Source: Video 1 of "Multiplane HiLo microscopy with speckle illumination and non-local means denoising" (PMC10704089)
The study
The authors build a fluorescence microscope that images nine depths at once on one camera. HiLo combines one uniformly lit and one laser-speckle-lit image to make an optically sectioned image. They test adding a non-local means (NLM) denoising step, which averages similar image patches, on simulations, a fixed slide and live zebrafish larvae.

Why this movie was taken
It is the live test on a fast-moving organ. The heart of an 8-day-old transgenic larva (isl2b:Gal4 UAS:Dendra), embedded in agarose right-side down, is filmed with a 40x, 0.8 NA objective. The signal is Dendra fluorescence; colour codes depth, not different markers, and the colour-to-depth key is not given here. Nine planes, 5.5 µm apart, are projected together. Left: basic HiLo. Right: NLM HiLo of the same recording. Acquired at 41 Hz, 1 ms exposure; whether the file keeps every acquired frame is not stated. Imaged volume 230 × 230 × 44 µm; no clock or scale bar.

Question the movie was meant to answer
How does the heart move and change shape over time, and how do the two reconstructions compare?

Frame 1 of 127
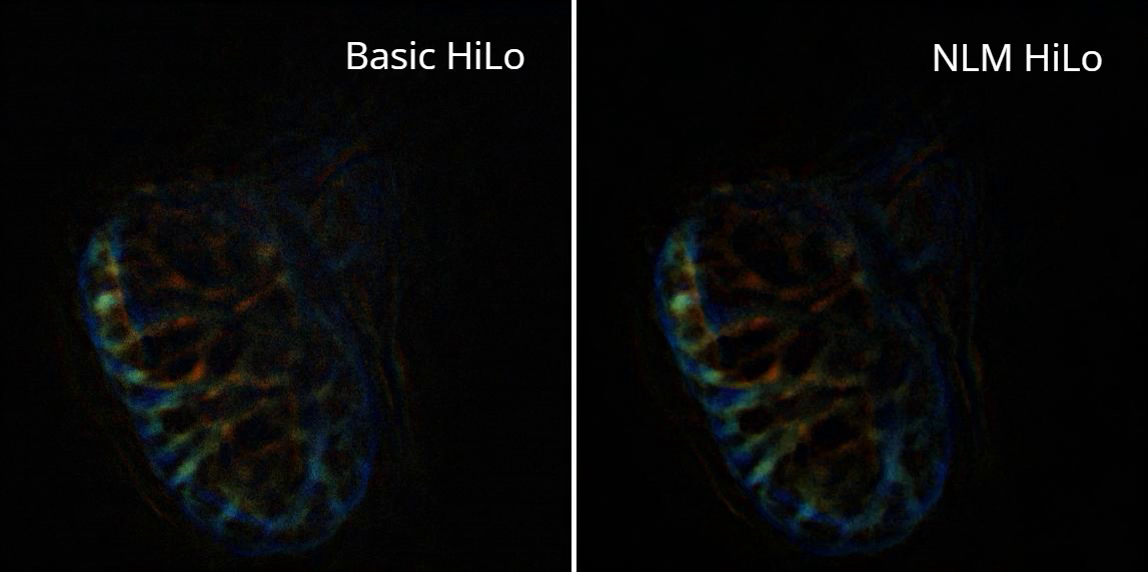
The larval zebrafish heart is a two-chambered pump: the atrium fills the ventricle through a valve, and the ventricle ejects blood into the bulbus arteriosus. In other work, larval hearts beat about two to three times a second, driven by a wave of excitation that passes from atrium to ventricle with a delay at the valve. By 8 days the ventricle has normally grown trabeculae, muscular ridges that project into the lumen and add contractile force. The movie probes how this wall and its inner meshwork deform through each beat, with nine planes captured together so that depths are not mixed across the cycle.

The large oval chamber is most likely the ventricle, since Dendra marks a thin outer wall joined to inward-running struts that enclose dark, presumably blood-filled spaces. Dendra is probably in cardiomyocytes, although the background does not name the expressing cells. The wall and the central struts lie mostly at different depths, as expected of a hollow, ridged chamber. A much fainter structure beside its upper end may be atrium or outflow tract. The open spaces and separated struts suggest a relaxed, filling ventricle, but one frame cannot fix the phase. The same struts appear in both reconstructions, with less grain after NLM, so they are unlikely to be denoising artefacts.

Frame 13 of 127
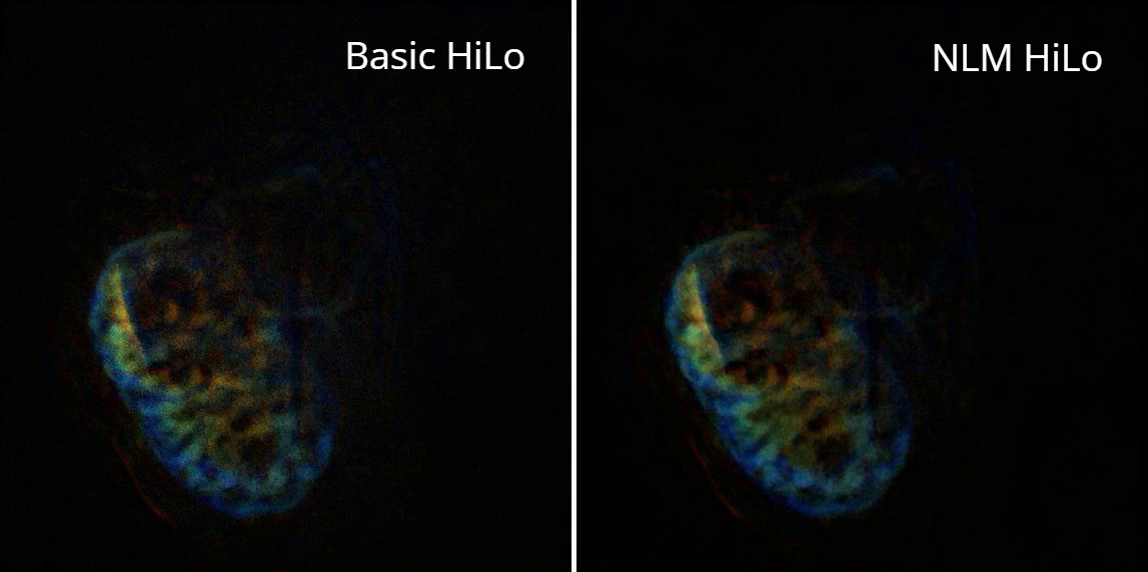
The ventricle is in systole. It stays at or near full size to about frame 4, so the opening frame was close to end-diastole, then loses about a sixth of its length by frame 11, roughly 0.2 seconds if every acquired frame was kept, and narrows mainly from its atrial side. The lower end travels furthest while the upper end hardly moves, and the wall draws away from a faint, stationary line of tissue outside it, so this is contraction rather than whole-heart drift. Trabeculae in the basal, middle and apical parts close up at similar rates, so the muscle shortens almost together along the chamber. In the last two frames the length no longer falls: the compact ventricle starts to slide as a whole toward its lower end.

Calcium release in the cardiomyocytes probably drives sarcomere shortening. The struts crowd, the spaces between them narrow, presumably as blood is expelled, and the wall looks thicker. Dendra is brightest near frame 4, as movement starts, and then fades while the tissue compacts, so motion between HiLo's paired exposures explains the flash better than packing; new expression would be far too slow. Meanwhile a faint arc comes to border a dark space beside the upper ventricle, probably the atrium refilling, although a bulbus distended by ejected blood is possible.

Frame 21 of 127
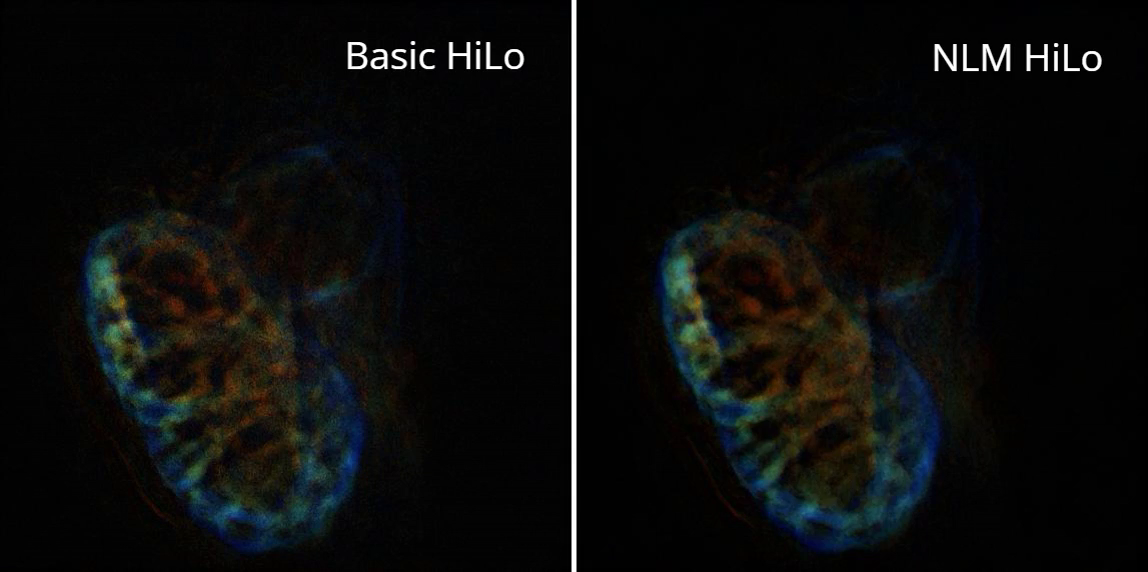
The ventricle ends systole, slides as a compact unit, and then refills. Until about frame 16 its length hardly changes while both ends move toward the lower end, so the lower end's early outward movement is travel of the whole chamber, not local relaxation. Lengthening begins around frame 16 and widening around frame 18; both are fastest in the last frame. The basal and middle trabeculae seem to start spreading a frame or two before those at the lower end. The struts separate into distinct cords and the spaces between them reopen, presumably with blood, as cardiomyocytes clear calcium and the compressed mesh unfolds. The central struts also appear to shift in depth, so the chamber deforms along the optical axis too.

The neighbouring chamber stays large and rounded through most of this filling, and its wall sharpens as its border next to the ventricle shifts away. A bulbus should deflate now, so an atrium is more likely. In larval hearts, atrial contraction is generally thought to supply much of ventricular filling. The atrium has lost only a little height by frame 21, so the earlier filling is probably relaxation and recoil, and the late acceleration may mark the onset of atrial emptying.

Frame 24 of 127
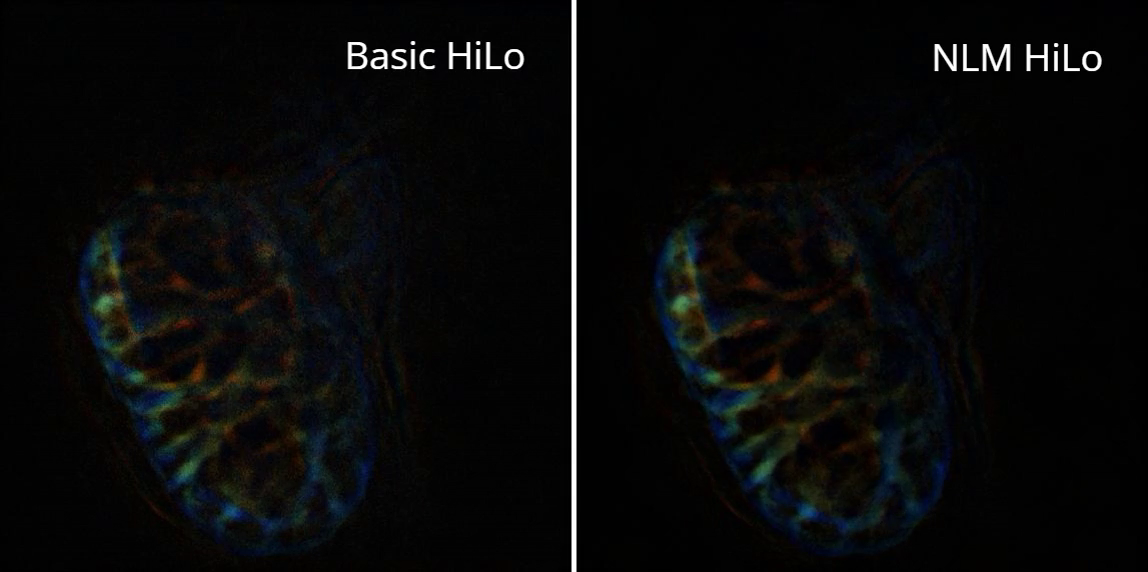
The atrium now contracts and gives the ventricle its final fill. Its rounded wall draws inward within a single frame and folds down to a faint, narrow remnant by the third, about 70 milliseconds if every frame was kept. Over the same frames the ventricle enlarges, so blood is presumably being driven through the open valve between them. This abrupt, reciprocal emptying strengthens the atrial identification over a bulbus and supports the late acceleration as the onset of atrial systole, though some dimming may be movement out of the imaged depth.

The ventricle expands mainly at its upper end and along the side facing the atrium; its lower end is already nearly full. Growth slows in the last frame, as expected near end-diastole. The trabeculae are pulled into longer, thinner cords across wider spaces. Dendra dims as the wall slows, probably because less motion falls between HiLo's paired exposures, with thinner muscle in each line of sight a smaller contributor. This stretch would preload the cardiomyocytes for the next beat.

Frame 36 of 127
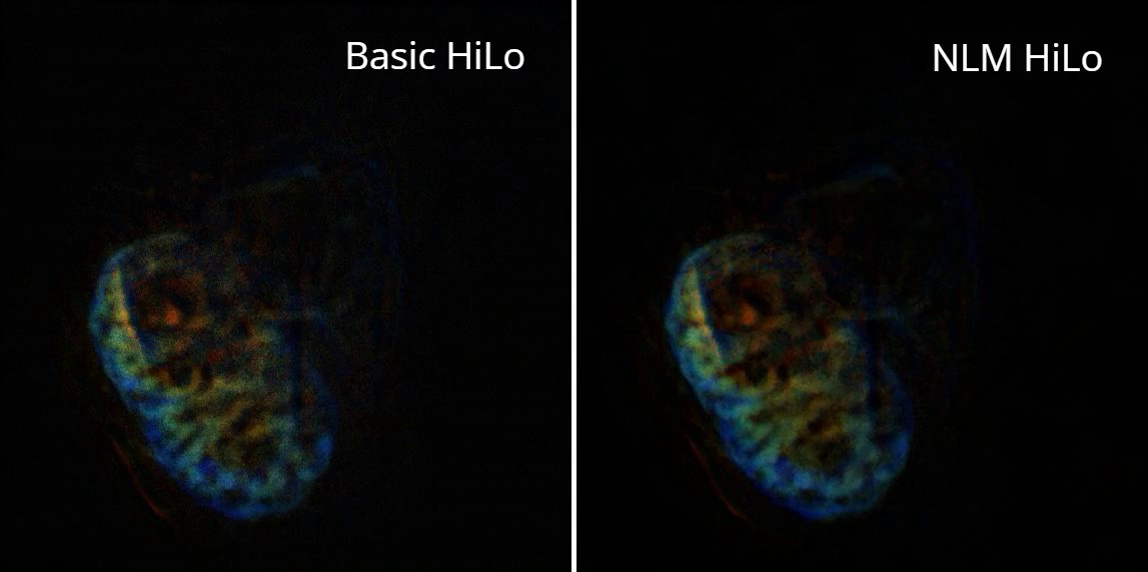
The ventricle enters its next systole after a brief full-size pause. It begins shrinking about five to six frames after the atrium started to fold, roughly 0.12 to 0.15 seconds if every frame was kept, consistent with conduction delay at the atrioventricular junction.

The lower end, probably the apex, brightens and lifts until about frame 33 while the upper end stays almost fixed. Basal, middle and apical trabeculae nevertheless draw together at nearly the same time and rate, so the lifting apex does not show that contraction starts there. By about frame 34 the chamber has reached its shortest length. It then slides toward the apex without shortening further, which produces most of the upper end's descent. What moves it is not shown; the filling atrium or the heart's attachments could do so. Optical mapping of adult zebrafish hearts has given both base-first and apex-first activation (PMC3439475), and motion here cannot decide between them.

The trabeculae again bunch together and the lumen spaces close, probably as cardiomyocytes shorten. Meanwhile the faint atrial arc reappears around a widening dark space: the atrium probably refills as the ventricle ejects. This repeats the first systole, supporting alternating chambers. NLM keeps the same sequence with less grain.

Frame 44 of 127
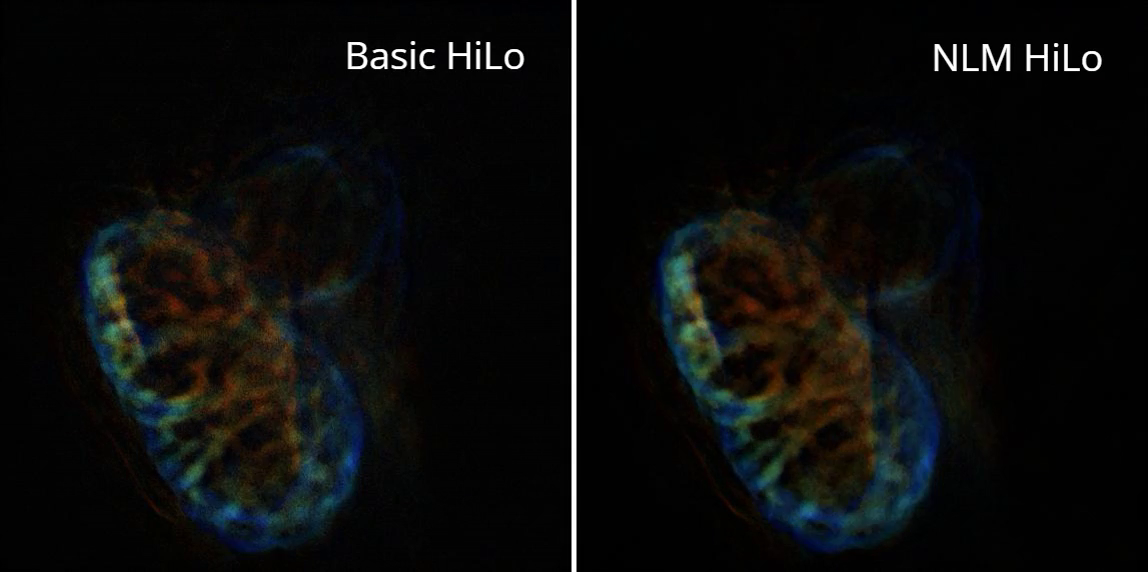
The ventricle passes end-systole and enters its second diastole, repeating the first one's sequence. Until about frame 38 its length stays at the minimum while the apex moves outward and the upper end sinks, so the closed chamber is sliding along its axis. It then lengthens: the upper end turns back at about frame 40 and, like the widening, moves fastest in the last few frames. Recurrence makes the slide a reproducible part of the beat, and the apex's outward start is therefore not evidence that it relaxes first.

Trabeculae separate into cords and the spaces between them reopen, presumably with blood, as cardiomyocytes relax. In the final frames the side facing the atrium bulges and the central struts shift in depth again, so the wall also unfolds along the optical axis.

The atrium stays large during early filling, then becomes rounder and more sharply outlined as ventricular expansion accelerates. Its wall may be tightening at the start of systole, but it has not clearly emptied. Matching phases recur about 23 frames apart, giving roughly 1.8 beats per second if every frame was kept.

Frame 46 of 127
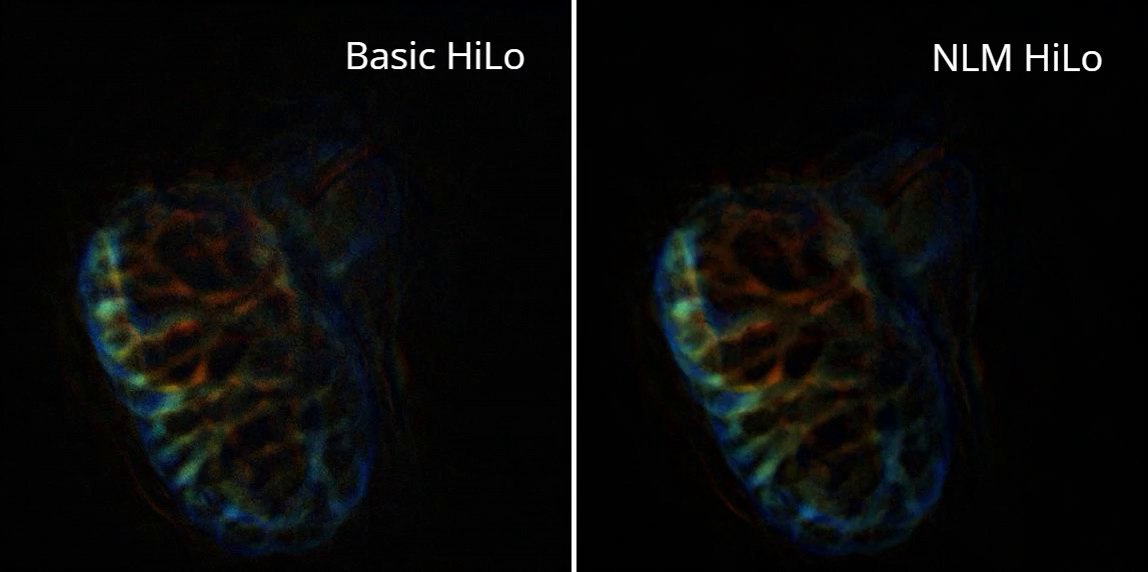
The atrium is in systole again, topping up the ventricle. Its rounded wall draws inward within one frame, and by the next only a smaller, faint remnant with thin, fold-like lines remains, about 50 milliseconds in all if every frame was kept. The border nearest the ventricle pulls away as the ventricle swells, so blood is presumably crossing the open valve. The collapse comes about 23 frames after the previous one, supporting a regular rhythm, and suggests the sharpened outline seen just before was atrial filling ending or contraction beginning.

The ventricle expands mostly at its upper end and atrial side, while the apex and opposite wall barely move, so this late fill stretches the chamber unevenly. Upper trabeculae are drawn into thin cords around large spaces, and the hazy band along the atrial side opens into a mesh of small compartments. Dendra stays bright during the fastest expansion and dims only as the wall slows, so the dimming mainly reflects less motion between HiLo's paired exposures rather than thinning muscle. The finest cords appear in both reconstructions, with less grain after NLM.

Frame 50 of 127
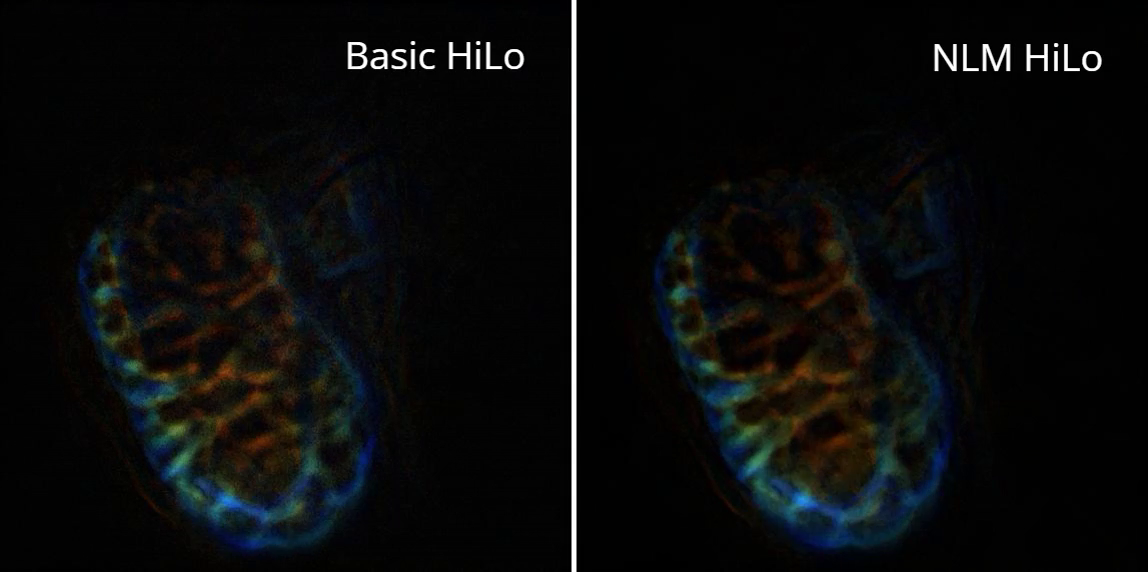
The ventricle passes through a brief end-diastolic pause and then starts its third systole. For about three frames its outline and stretched trabeculae barely move, and Dendra is dimmest, as expected when little motion blurs HiLo's paired exposures. By the last frame the apical wall has brightened, its inner layer has edged inward, and labelled tissue fills in the lower lumen, while the upper end and its cords remain wide open. Shortening cardiomyocytes probably begin to thicken the apical wall and gather trabeculae there, though haze from the new movement contributes to the brightness.

This onset again follows atrial collapse by about five frames, near 0.1 seconds if every frame was kept, and comes about 23 frames after the previous one. The repeated lag supports a stable atrioventricular delay. The apex is where movement shows first, but the rest of the chamber starts to shorten within about a frame, and the apex is also the end free to move, so its lead does not show where excitation begins. The atrium remains a small, angular remnant whose wall brightens slightly; it has not visibly begun refilling.

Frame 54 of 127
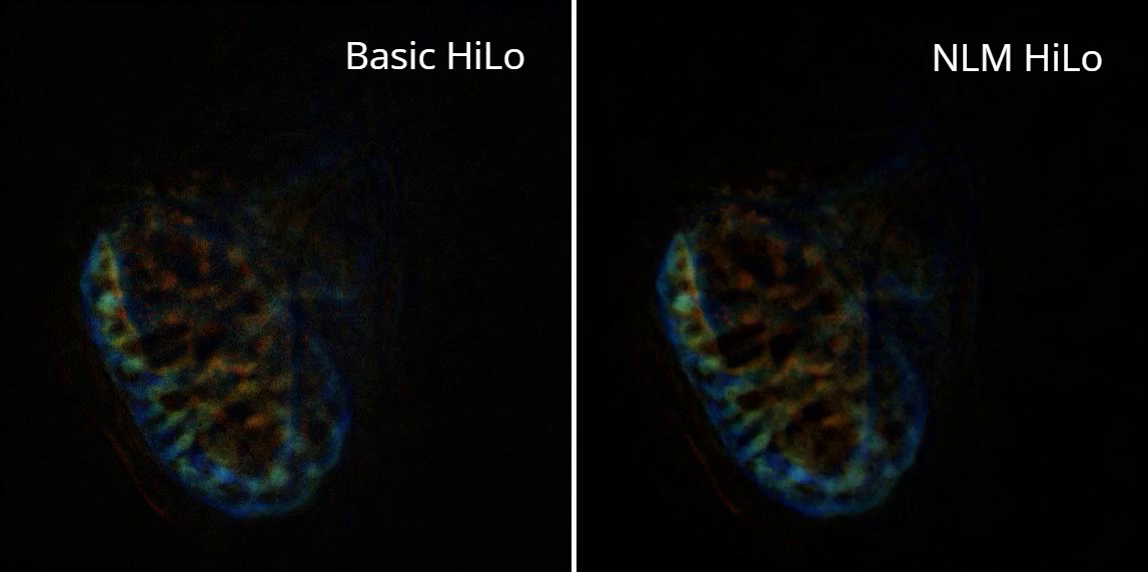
The ventricle is now shortening along its length, in the early, fast part of its third systole. Its apex lifts steadily and the lower wall on the atrial side moves inward, narrowing the compartments behind it, while the upper opposite wall hardly moves. The apex also pulls away from the stationary line of tissue outside it, so this is contraction rather than drift.

Trabeculae draw together at similar rates in the apical, middle and basal parts, so all levels are shortening at once although the apex covers most distance. Cords stretched across the upper lumen break up into short segments and spots, probably because they shorten, slacken or tilt out of depth. Large spaces remain, so ejection, if under way, is far from complete. The apical wall does not keep brightening, so Dendra intensity is a poorer guide to contraction than wall motion.

The small atrial remnant spreads into a fainter, broader area, and its lower border moves toward the retreating ventricle. The atrium is probably relaxing and starting to refill, perhaps helped by ventricular contraction pulling on the atrioventricular junction.

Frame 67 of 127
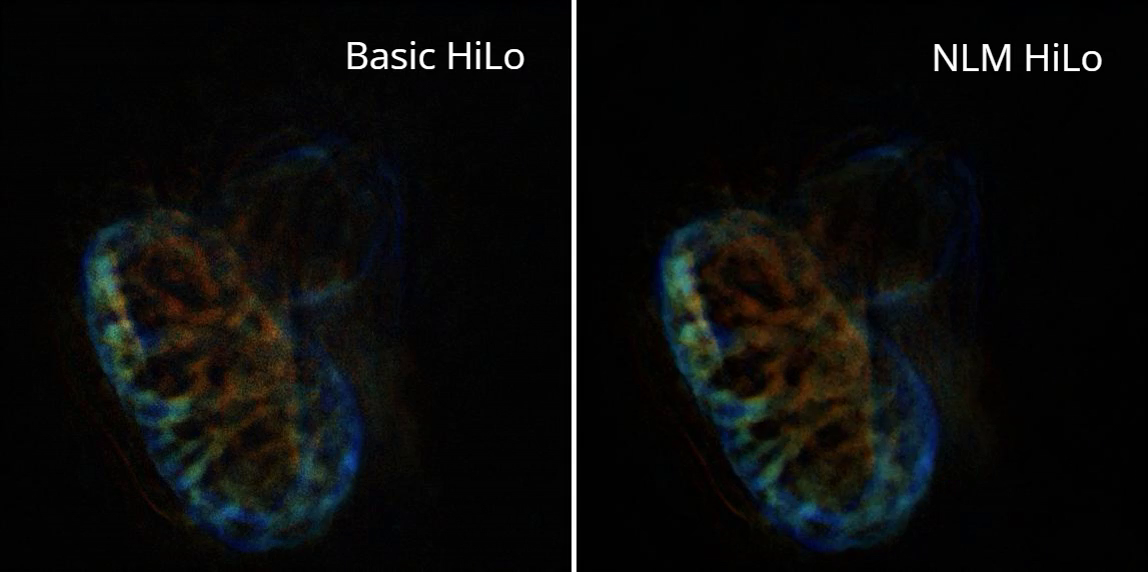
The ventricle completes its third systole and swings into diastole, about 23 frames after the same phase of the previous beat, so the rhythm holds near 1.8 beats per second if every frame was kept. It reaches its shortest length by about frame 57, with trabeculae crowded and lumen spaces narrow, probably because shortening cardiomyocytes have expelled most of the blood they will eject.

From then until about frame 61 the length barely changes: the apex moves outward while the upper end sinks by a similar distance. The closed chamber therefore slides bodily along its axis for roughly 0.1 seconds, and the upper end's descent here is not further contraction. The atrium enlarges during the slide and may push the ventricle along, though elastic attachments could also pull it.

The upper end then rebounds and the atrial side bulges fastest in the last frames, as trabeculae spread and the central ones shift in depth, presumably during refilling. The atrium is by then a rounded, sharply bordered chamber that has not yet emptied, so it is probably near the start of its own systole.

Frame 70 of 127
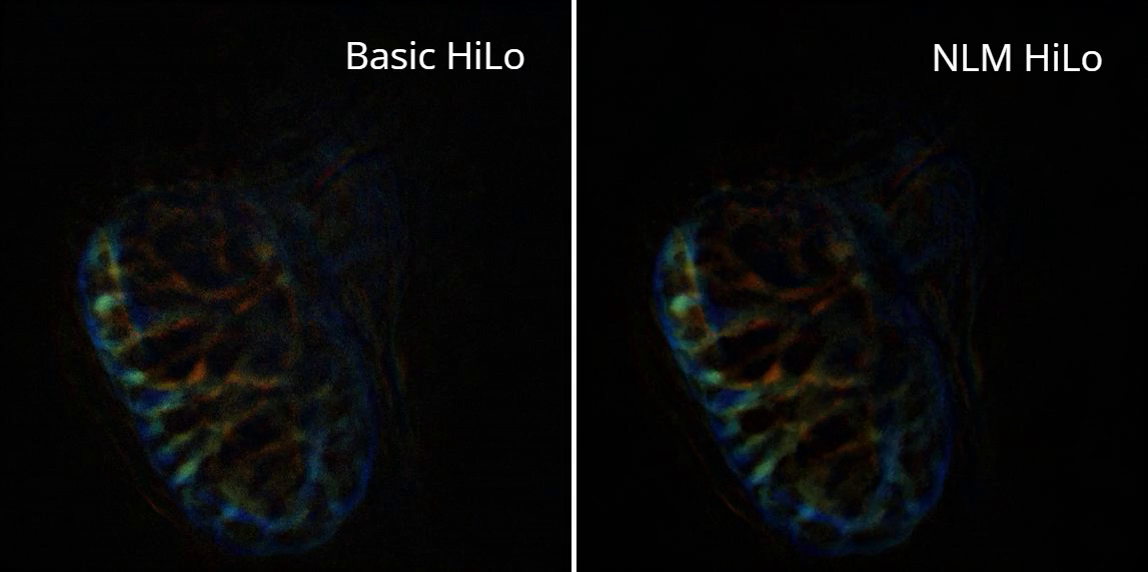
The atrium empties for the third time in the movie and gives the ventricle its late-diastolic fill, again about 23 frames after the previous collapse, so the pacemaker rhythm is holding steady. The atrial wall draws inward within one frame and by the third is a faint, folded remnant, about 70 milliseconds if every frame was kept. This confirms that the rounded, sharply bordered atrium in the last note was about to contract.

The ventricle takes up the blood, presumably through the open atrioventricular valve, mainly by rising at its upper end and filling out the notch on its atrial side, while the apex barely moves. Most of this expansion comes in the first two frames. Trabeculae are drawn into taut cords, and compartments open behind the atrial-side wall.

Dendra keeps dimming in the last frame although the outline has almost stopped growing, so in-plane stretch alone cannot explain it. Continued thinning along the optical axis is possible, but HiLo combines two exposures, so slower motion could also reduce false haze.

